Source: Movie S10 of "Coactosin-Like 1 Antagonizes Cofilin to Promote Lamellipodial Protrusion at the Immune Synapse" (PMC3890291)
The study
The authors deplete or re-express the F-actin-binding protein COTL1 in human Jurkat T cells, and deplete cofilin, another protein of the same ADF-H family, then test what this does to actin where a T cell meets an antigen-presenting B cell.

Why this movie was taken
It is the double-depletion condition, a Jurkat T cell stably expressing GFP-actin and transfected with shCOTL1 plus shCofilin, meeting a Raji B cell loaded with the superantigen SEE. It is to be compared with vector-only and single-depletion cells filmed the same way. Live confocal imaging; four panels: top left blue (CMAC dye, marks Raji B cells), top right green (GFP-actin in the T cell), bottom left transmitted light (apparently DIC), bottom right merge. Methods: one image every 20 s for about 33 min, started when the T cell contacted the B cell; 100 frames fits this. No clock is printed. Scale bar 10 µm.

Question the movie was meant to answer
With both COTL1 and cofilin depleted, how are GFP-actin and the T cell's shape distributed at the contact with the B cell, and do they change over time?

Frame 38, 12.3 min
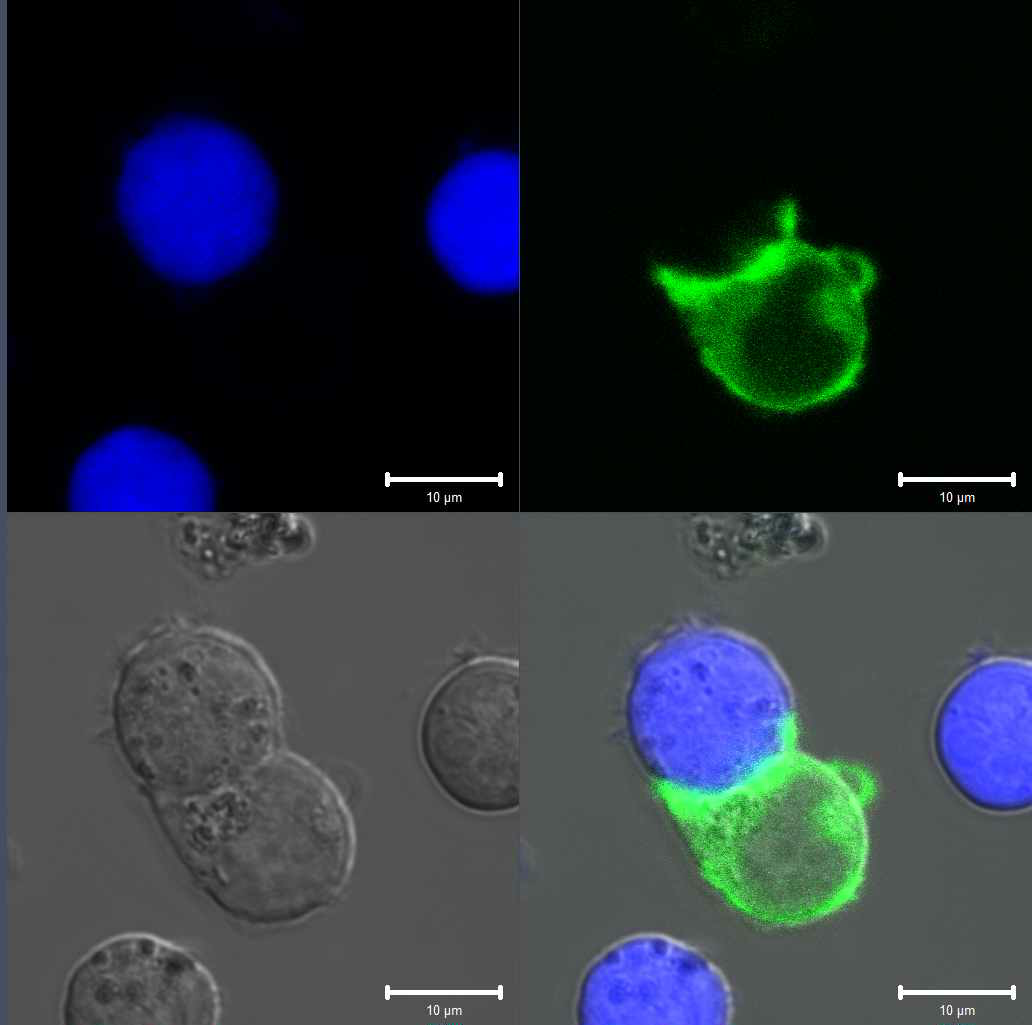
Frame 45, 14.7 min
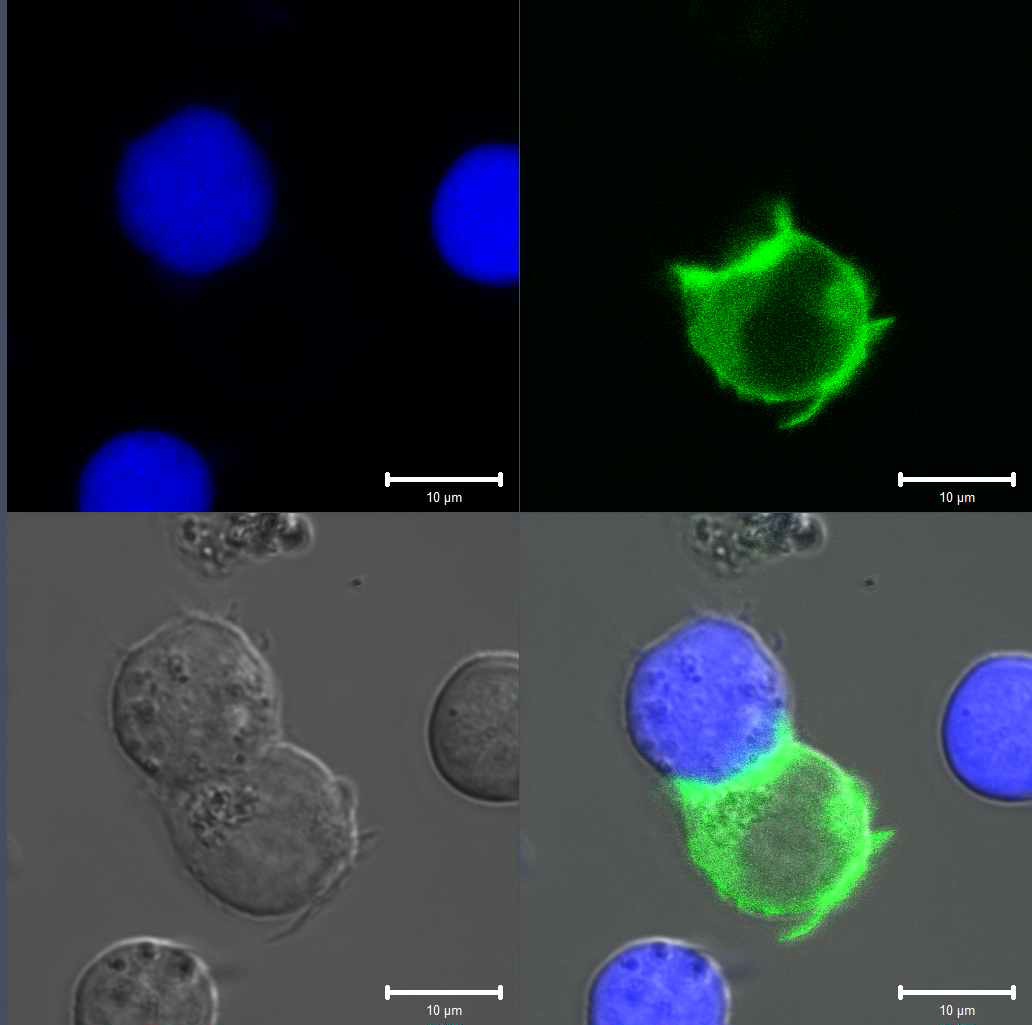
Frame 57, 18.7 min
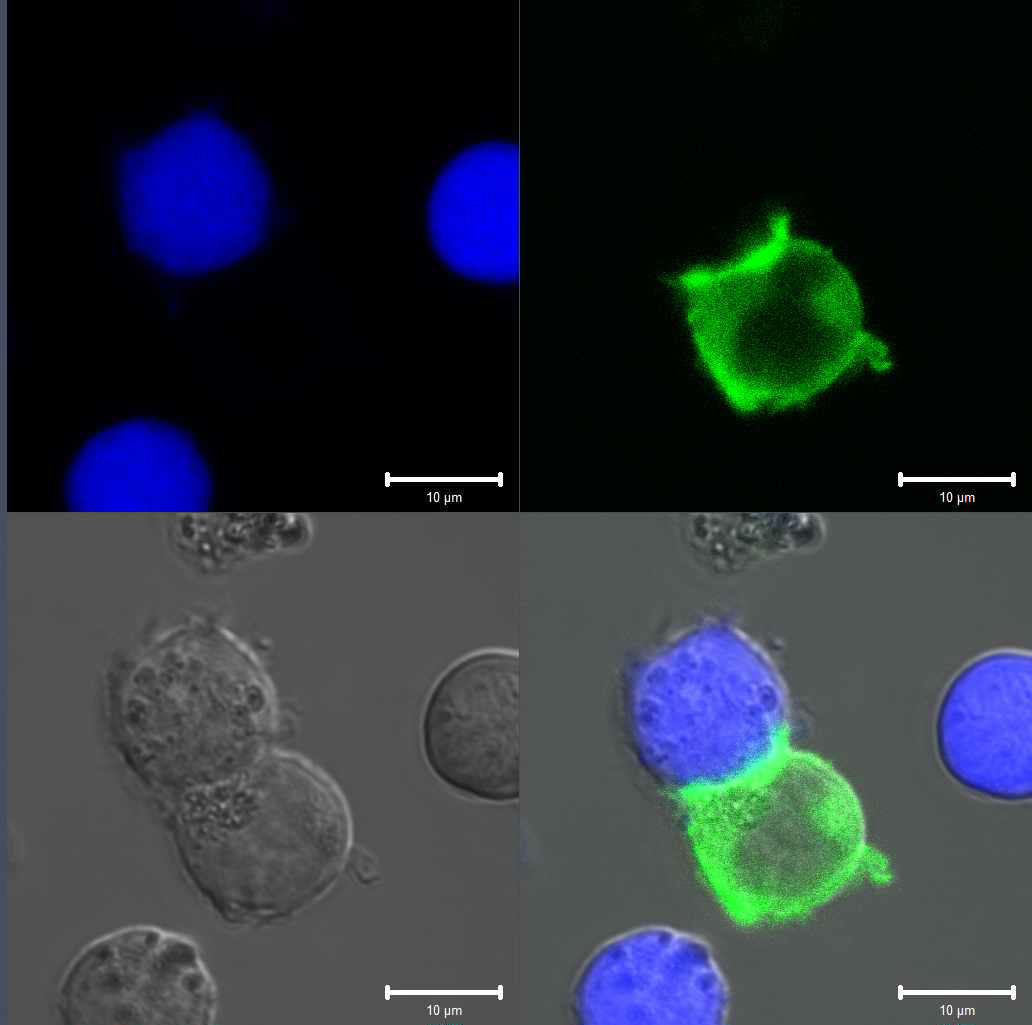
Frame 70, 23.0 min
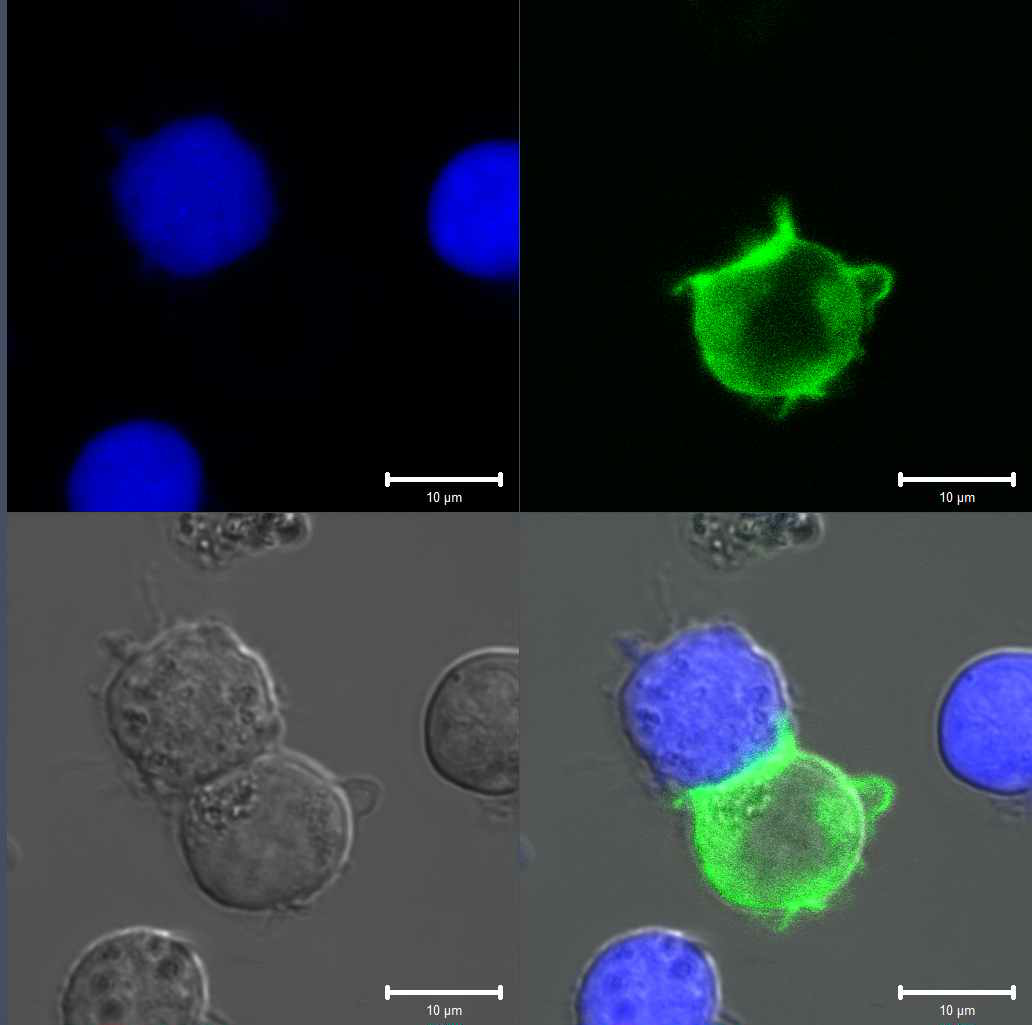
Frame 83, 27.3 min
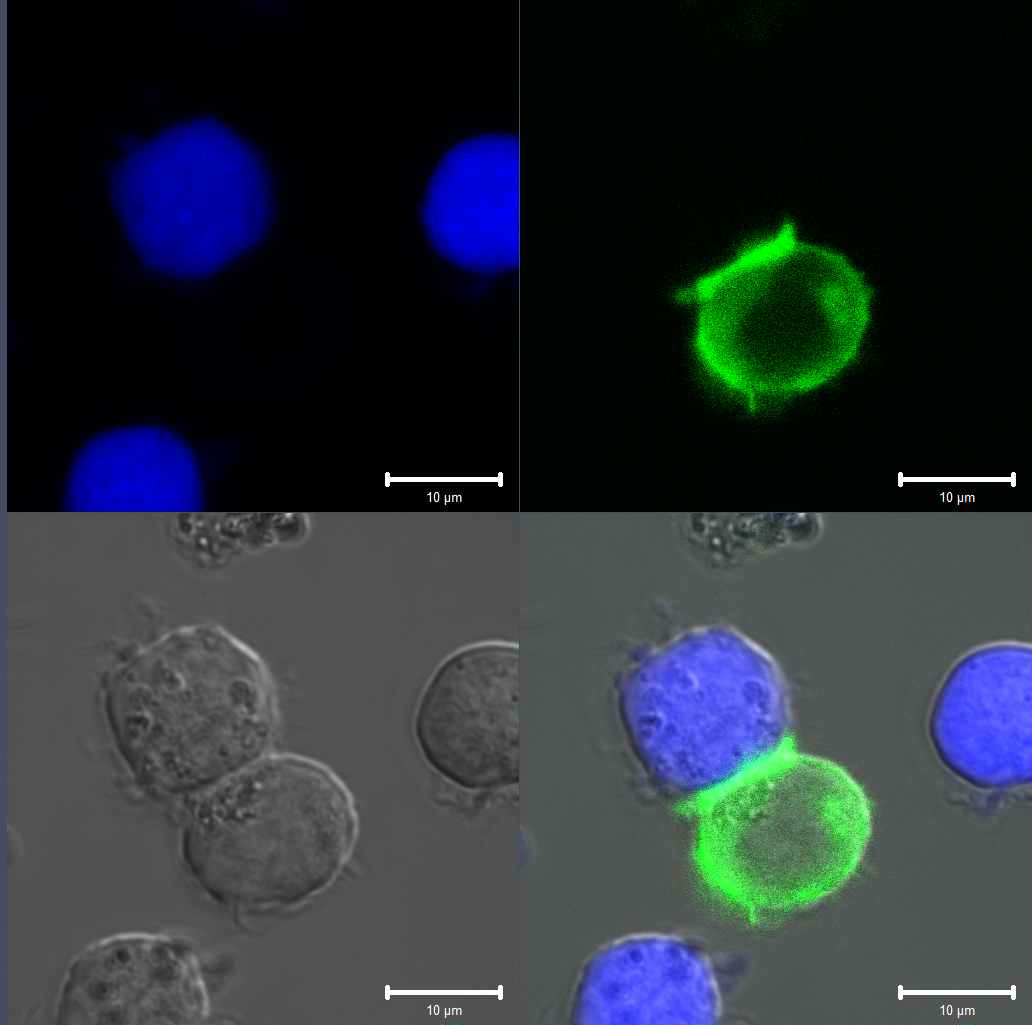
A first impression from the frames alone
Free-side ruffles may form one circulating sequence that repeats after about 11 min, rather than independent random ruffles. Frames: the ruffles seem to follow the same order twice. A shoulder loop (about 11.3-13.0 min) is followed by a rear flap (13.0-16.7 min), then a left-rear flap and bright corner (16.0-20.7 min). A second shoulder sheet and loop (20.7-24.3 min) is followed by a rear spike and fan (23.0-27.3 min), then a left-rear lobe (28-31 min). Within each sequence the rear structure's tip drifts along the cortex toward the left flank, in the same direction both times. The earlier rear cap (2.7-4.0 min) precedes the 14 min flap by about the same interval. The bright zone beside the nucleus stays on the free flank, so whole-cell rotation is an unlikely cause. Established: cortical actin can behave as an excitable medium with travelling waves and a refractory period. Inference: once the synaptic lamella recedes, the free cortex may carry a slow circulating wave blocked at the synapse. Counter-evidence: the side-spike lobe (15-19 min) stays in place, and only two sequences are visible.

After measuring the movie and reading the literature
Free-side T cell ruffles: no circulating wave shown
In one T cell lacking two actin regulators, ruffles on the side away from its partner cell appear twice at several sites and often slide the same way, but nothing measured shows a single wave circling the cell every 11 minutes.

Tests first. The claim needs a continuous slanted streak round the cell, recurrence better than shuffling, and 3D or other cells. The first failed; recurrence gave conflicting results; the last cannot be run. I also had no calls left for a planted-wave control, so my negative recurrence test has unknown power.

As the actin-rich lamella at the B cell recedes, thin sheets, loops and spikes appear on the rest of this T cell. They are real, seen in GFP-actin and as fine edges in transmitted light.

The reader noticed two things that partly hold. By sector onset, shoulder, rear and left rear fire in the same order in 2 of 2 rounds: frames 38, 42, 59 and 65, 69, 78. And between frames 35 and 66 the outline pattern slides clockwise by about 2 degrees per frame, about 0.75 µm/min, while interior actin, the bright zone and the granules stay nearly in place, so the cell is not turning. Clockwise events number 8 of 12 overall, and 6 of 8 to 6 of 6 in frames 31-71 depending on threshold. That window was chosen after looking.

Much speaks against one circulating wave. The kymograph has short separate streaks, with quiet cortex between shoulder and rear, which start within about four frames of each other in both rounds. Two of five sectors break the order: the side lobe begins after the rear and never returns, and the 124-160 degree sector does not fire again. At 2-5 degrees per frame the trip to the left rear would take 32-80 frames; the observed delays are 21 and 13. The last left-rear lobe slides back, 233 to 217 degrees. Late drift is counter-clockwise in the edge map but clockwise in the rim map.

Eleven minutes is not established. Shoulder peaks are 34 frames apart, but sector onset gaps are 27, 27 and 19. After detrending, recurrence is no better than chance (p = 0.78); without it, recurrence was positive at 25 frames, the window edge, and absent near 33.

I favour separate ruffles at favoured sites that fold or slide briefly, at about 65%. The cause is untested: single-plane crossing and two Raji cells 3-8 µm away may matter.

None of five other conjugate movies shows the pattern, one cell each, so nothing follows about the knockdown. Figure 6B shows the first round without comment; Figure 3E shows smooth free sides. Periodic, lateral and spiral ruffles are known in fibroblasts (PMC4289068). Only the setting is new.

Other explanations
1. One circulating excitable wave, about 11 min: about 6%. For: same three-site order 2 of 2, common drift, shoulder peaks 34 frames apart, shoulder-left-rear correlation 0.91 at +16 frames. Against: no continuous streak, missing second side lobe, reversal; at the 2-5 deg/frame of most streaks, 55 to 215 deg takes 32-80 frames, while left-rear onset follows the shoulder by 21 and 13 frames.
2. Local one-handed drift or loosely coupled sites without one wave: about 20%. For: the drift counts above. Against: 8/12 overall is p about 0.4; 6/6 at the strictest threshold (p about 0.03) is post hoc.
3. Whole-body rotation: about 3%. Against: interior GFP shift averages 0.7-1.9 deg over 10-20 frames, bright zone mostly 70-80 deg, granules stay at the contact. DIC over long lags was unstable.
4. Other, about 6%.
Contributors, not exclusive: sheets crossing the plane (untested, no z-stack); neighbouring Raji cells, whose nearest points face 212-220 deg (gap 2.8-6.0 µm) and 61-69 deg (5.6-8.3 µm), matching two ruffle sites (causal role untested).

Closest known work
Nearest opened: PMC4289068 (passages): circular dorsal ruffles on fibroblasts re-appear periodically at fixed places, travel laterally between nucleus and edge, and rarely spiral with 5-10 min per turn. Same: recurring lateral actin ruffles on a minutes scale. Different: adherent fibroblasts, many cycles, continuous kymograph streaks. What is left as new: only the setting, large free-side ruffles with local drift in one synapse-engaged Jurkat cell depleted of COTL1 and cofilin.
PMC12936205 (opened, passages): outward actin waves in primary T-cell synapses, missing in Jurkat; contact plane, not free cortex.
Not opened, search summaries only: PMC5762918, fast cortical waves in immune cells; PMC8253594, cofilin-1 plus ADF loss raises cortical actin in melanoma cells; PMC11507850, ordinary ruffles.
PMC3890291: the source, opened.

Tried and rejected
First kymograph run returned nothing; rewritten. Whole-movie autocorrelation was positive (edge p = 0.004, rim 0 of 2,000) but peaked at the window edge, lag 25, not 33, and its null destroys the slow rise shared by all sectors; I give it little weight, which is a judgement. The detrended test (p = 0.78) is weak too: two rounds, no planted-wave control. Sector correlation of shoulder with left rear, 0.91 at +16, rests on two smooth cycles; the 160-190 sector peaks at -24 and the 90-124 sector at -19. The fan's R+9 ring position runs 200 to 162 in frames 63-69, part of it probably the fading left-rear lobe. S4 and early S9 kymographs suffer threshold noise and mis-centring, so frames were used. Not run, tool budget spent: planted-wave power test, event-level permutation, z-stack (none exists).

